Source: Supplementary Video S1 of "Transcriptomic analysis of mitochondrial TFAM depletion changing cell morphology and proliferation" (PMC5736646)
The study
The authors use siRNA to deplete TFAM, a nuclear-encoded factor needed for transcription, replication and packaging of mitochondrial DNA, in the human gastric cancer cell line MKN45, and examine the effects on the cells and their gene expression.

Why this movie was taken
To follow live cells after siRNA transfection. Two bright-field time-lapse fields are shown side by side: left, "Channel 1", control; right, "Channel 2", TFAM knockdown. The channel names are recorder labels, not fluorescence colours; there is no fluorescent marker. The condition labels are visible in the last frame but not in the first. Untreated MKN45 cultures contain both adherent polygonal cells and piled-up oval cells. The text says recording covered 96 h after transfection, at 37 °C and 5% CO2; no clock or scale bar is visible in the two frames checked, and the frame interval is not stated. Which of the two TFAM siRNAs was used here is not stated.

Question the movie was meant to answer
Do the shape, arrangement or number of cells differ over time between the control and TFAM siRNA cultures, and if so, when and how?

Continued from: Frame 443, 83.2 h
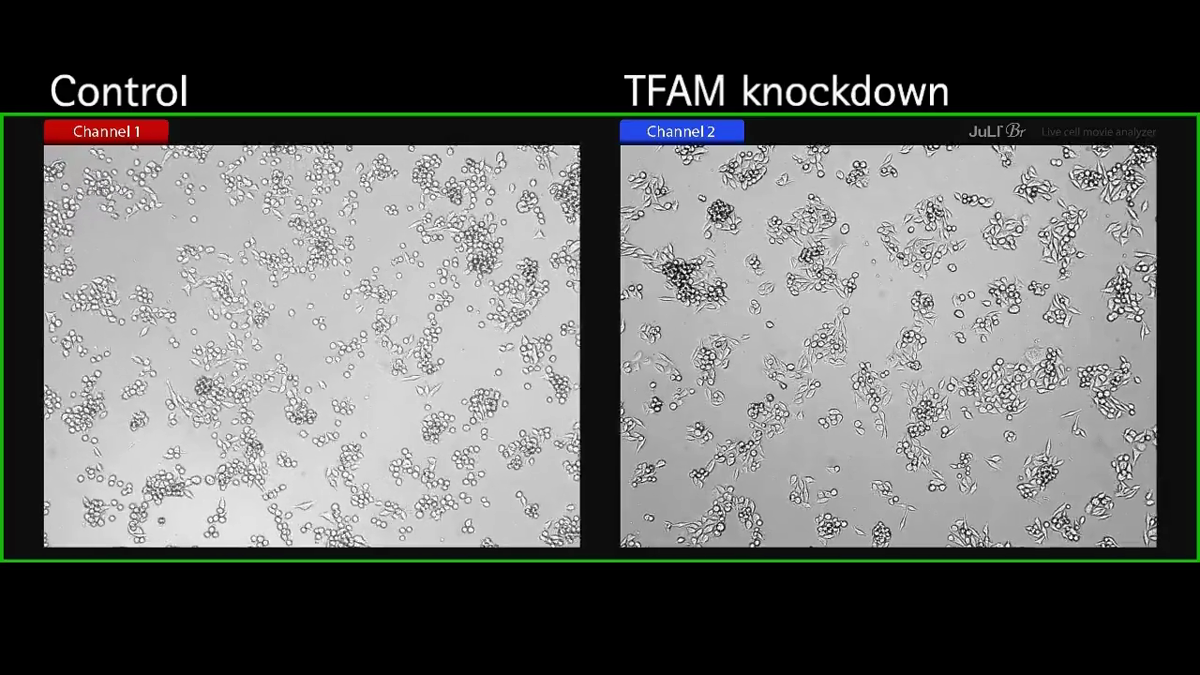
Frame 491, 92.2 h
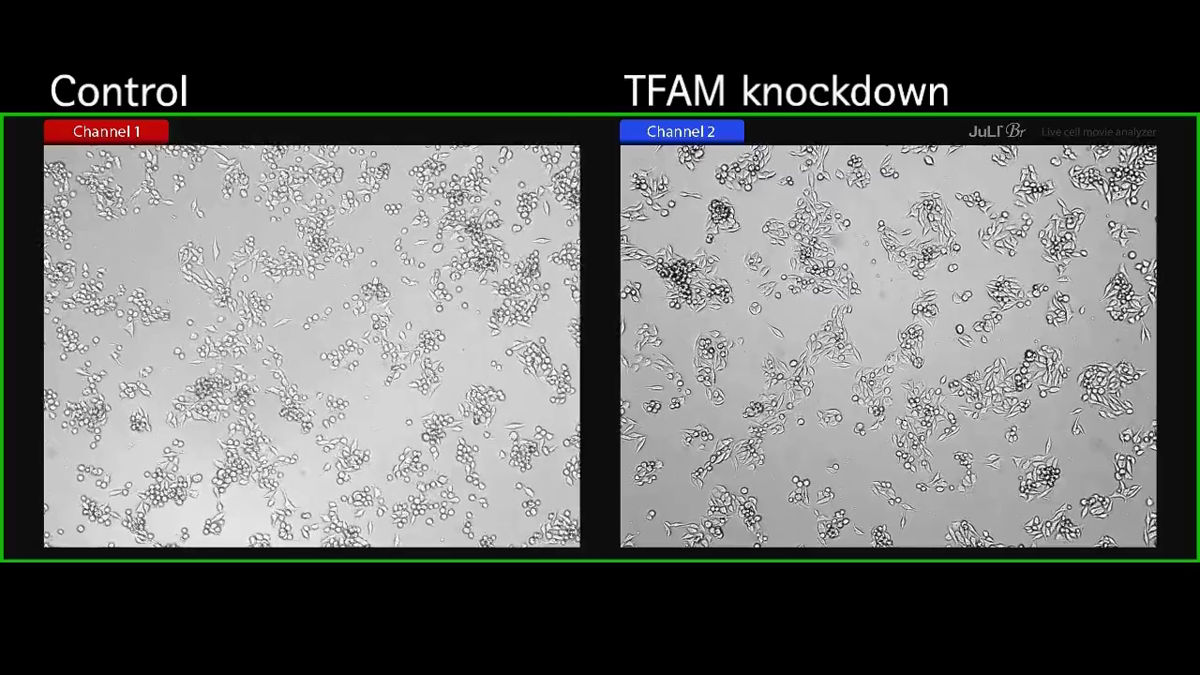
TFAM siRNA cells keep spreading around cohesive cores. The dark, rounded clump keeps its packed centre throughout, while tapered cells fan out below it, so margin cells gain a hold on the dish without dissolving the pile. Central knockdown groups also broaden into aprons of tapered cells. Beside the dark clump, the two daughters of an isolated cell stay round until about 87 h, then flatten in opposite directions into one long, joined spindle by 90.4 h: spreading resumes several hours after division.

A very large, flat cell beside another knockdown aggregate draws in from about 84.3 h and is a big, clear-centred sphere by 85.5 h. It stays round for about 4 h, then breaks into several lobes at 89.6 h. This suggests a giant, probably polyploid cell entering a prolonged mitosis and dividing abnormally, although blebbing death cannot be excluded. A nearby round cell of ordinary size cleaves at about 92 h.

Control cells still combine bridging with spreading. A small dark clump merges with the looser group below by about 87.7 h, two neighbouring groups form one diagonal array by 92.2 h, and a round-celled chain becomes tapered before gathering into smaller groups. The control now spreads more, but it still has about twice as many recognisable round cells; number remains uncertain.

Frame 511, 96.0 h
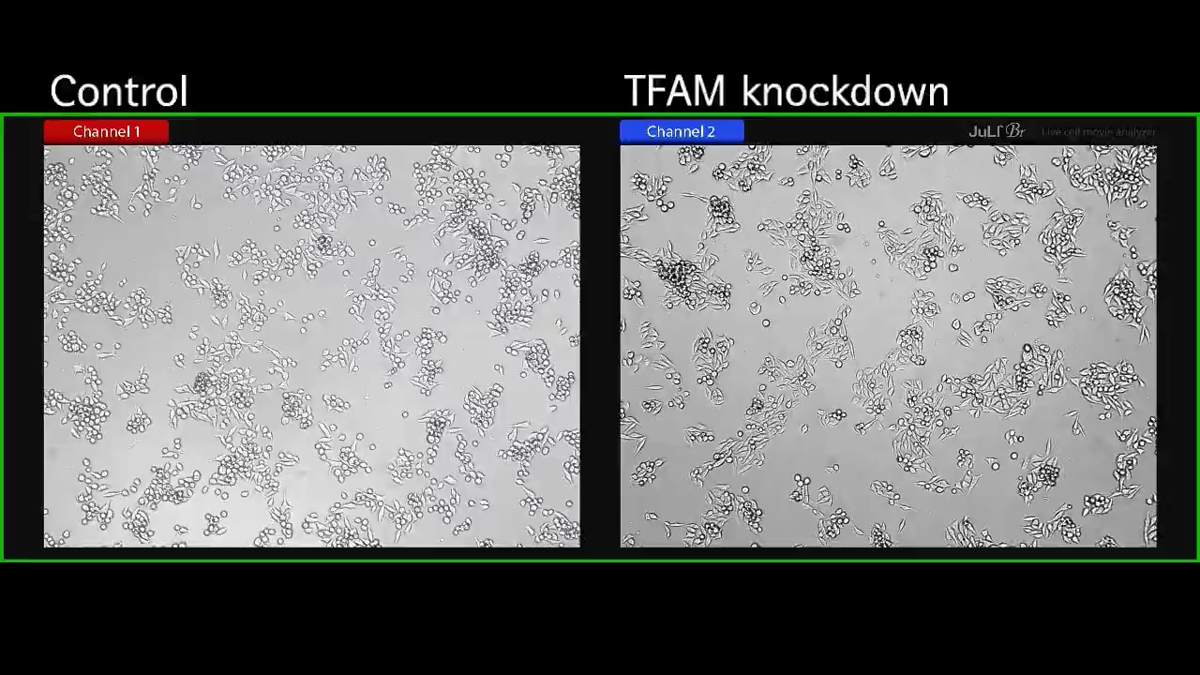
Control cells are still remodelling their groups at the end of the recording, with traction opening some and cohesion piling up others. A compact central control cluster loosens from about 93.6 h into a branched array of tapered cells by 96.0 h, probably as its members gain hold on the dish. Nearby, a broad clump narrows into a column, its upper end becoming darker and more overlapped from about 94.7 h, and another dark knot forms in a looser group by 94.1 h. Such reversals suggest a shifting balance of adhesions rather than one-way spreading.

In the TFAM siRNA culture, most groups are now sheets of flat, angular or tapered cells carrying only a few round ones. The largest clump and the dark, rounded clump keep their packed cores. A round knockdown cell still divides at about 95.4 h.

Overall, TFAM siRNA cells become more extensively spread from about 36 h. By 64 h they have about half the control's recognisable round cells, and late control spreading narrows the gap only slightly, about 235 against 490 at 96 h. Mitochondrial stress could alter adhesion, but one field per condition cannot establish this. Both populations grow by division; the knockdown covers a little less area with flatter, broader cells, so it probably holds fewer cells, but the number is unresolved.

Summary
MKN45 cells first bind one another and only later grip the dish, so their groups reflect a balance between cell-cell cohesion and traction on the substrate. Both cultures begin as scattered round cells. By 5.6 h, collision and sticking have gathered them into chains and clumps, which then fold and compact through about 11 h. From about 16-22 h a few cells draw out into spindles, probably through integrin adhesion and actin-driven protrusion. From about 29 h, traction stretches, bridges and splits groups, yet margin cells still round up again within hours.

Cells divide throughout in both cultures, clearly from 10.9 h in the knockdown and 12.2 h in the control: isolated round cells elongate and become touching pairs within about 20 minutes, without first spreading. Knockdown cells still divide at 83, 92 and 95 h, so TFAM siRNA does not stop division within 96 h.

TFAM siRNA cells spread much more widely from about 36 h, until most knockdown groups are flat sheets with a few piled cores. Control cells spread more after about 75 h but stay largely round. TFAM loss itself is not visible here.

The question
Shape differs strongly. Recognisable round cells (an undercount in piles) start nearly equal, about 585 control and 541 knockdown, and stay close to 22 h. They then part: 417 and 319 at 35.8 h, 543 and 275 at 64.0 h, 576 and 247 at 83.2 h, 493 and 236 at 96.0 h. The weaker control contrast does not explain this, nor does cell number alone, because cells cover nearly equal areas at 64 h. Arrangement differs too: both cluster, but the control forms mounds and columns of round cells, while the knockdown forms flat sheets and aprons. Number is unresolved. Both fields fill, but at 96 h the knockdown covers slightly less area with flatter, broader cells, so it probably holds fewer; it also started slightly sparser. Only one field per condition was recorded.

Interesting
1. Cells aggregate well before they spread, although MKN45 is reported to carry an E-cadherin mutation in the calcium-binding domain and showed no calcium-dependent aggregation in a shaking assay (PMC2362351). Other adhesion molecules may bind them. The order is clear and the mechanism is a guess. Calcium removal and adhesion-molecule knockdown from plating would test it.

2. Knockdown cells spread earlier and more completely. Mitochondrial stress signalling could strengthen adhesion to the dish. In another gastric line, AGS, TFAM knockdown sped wound closure while growth stayed similar to 72 h and fell later (PMC8836428). My confidence in the shape difference is high for these fields, and in TFAM as its cause moderate. Matched-density replicates with both siRNAs, siRNA-resistant TFAM rescue and blinded scoring would settle this.

3. Clumps sort into packed cores and spread margins, and one dark knockdown clump stays compact to 96 h. Its cells may be more cohesive, lack access to the dish, or be dying. Viability and cell-cycle reporters with confocal stacks would show which.

4. Two large knockdown cells seem to divide abnormally: one forms clefts at 26-28 h that close again, and a giant flat cell rounds for about 4 h before breaking into lobes at 89.6 h. These could be failed or multipolar divisions of polyploid cells. Two cases cannot link them to TFAM loss; a nuclear marker and counts in both cultures would.

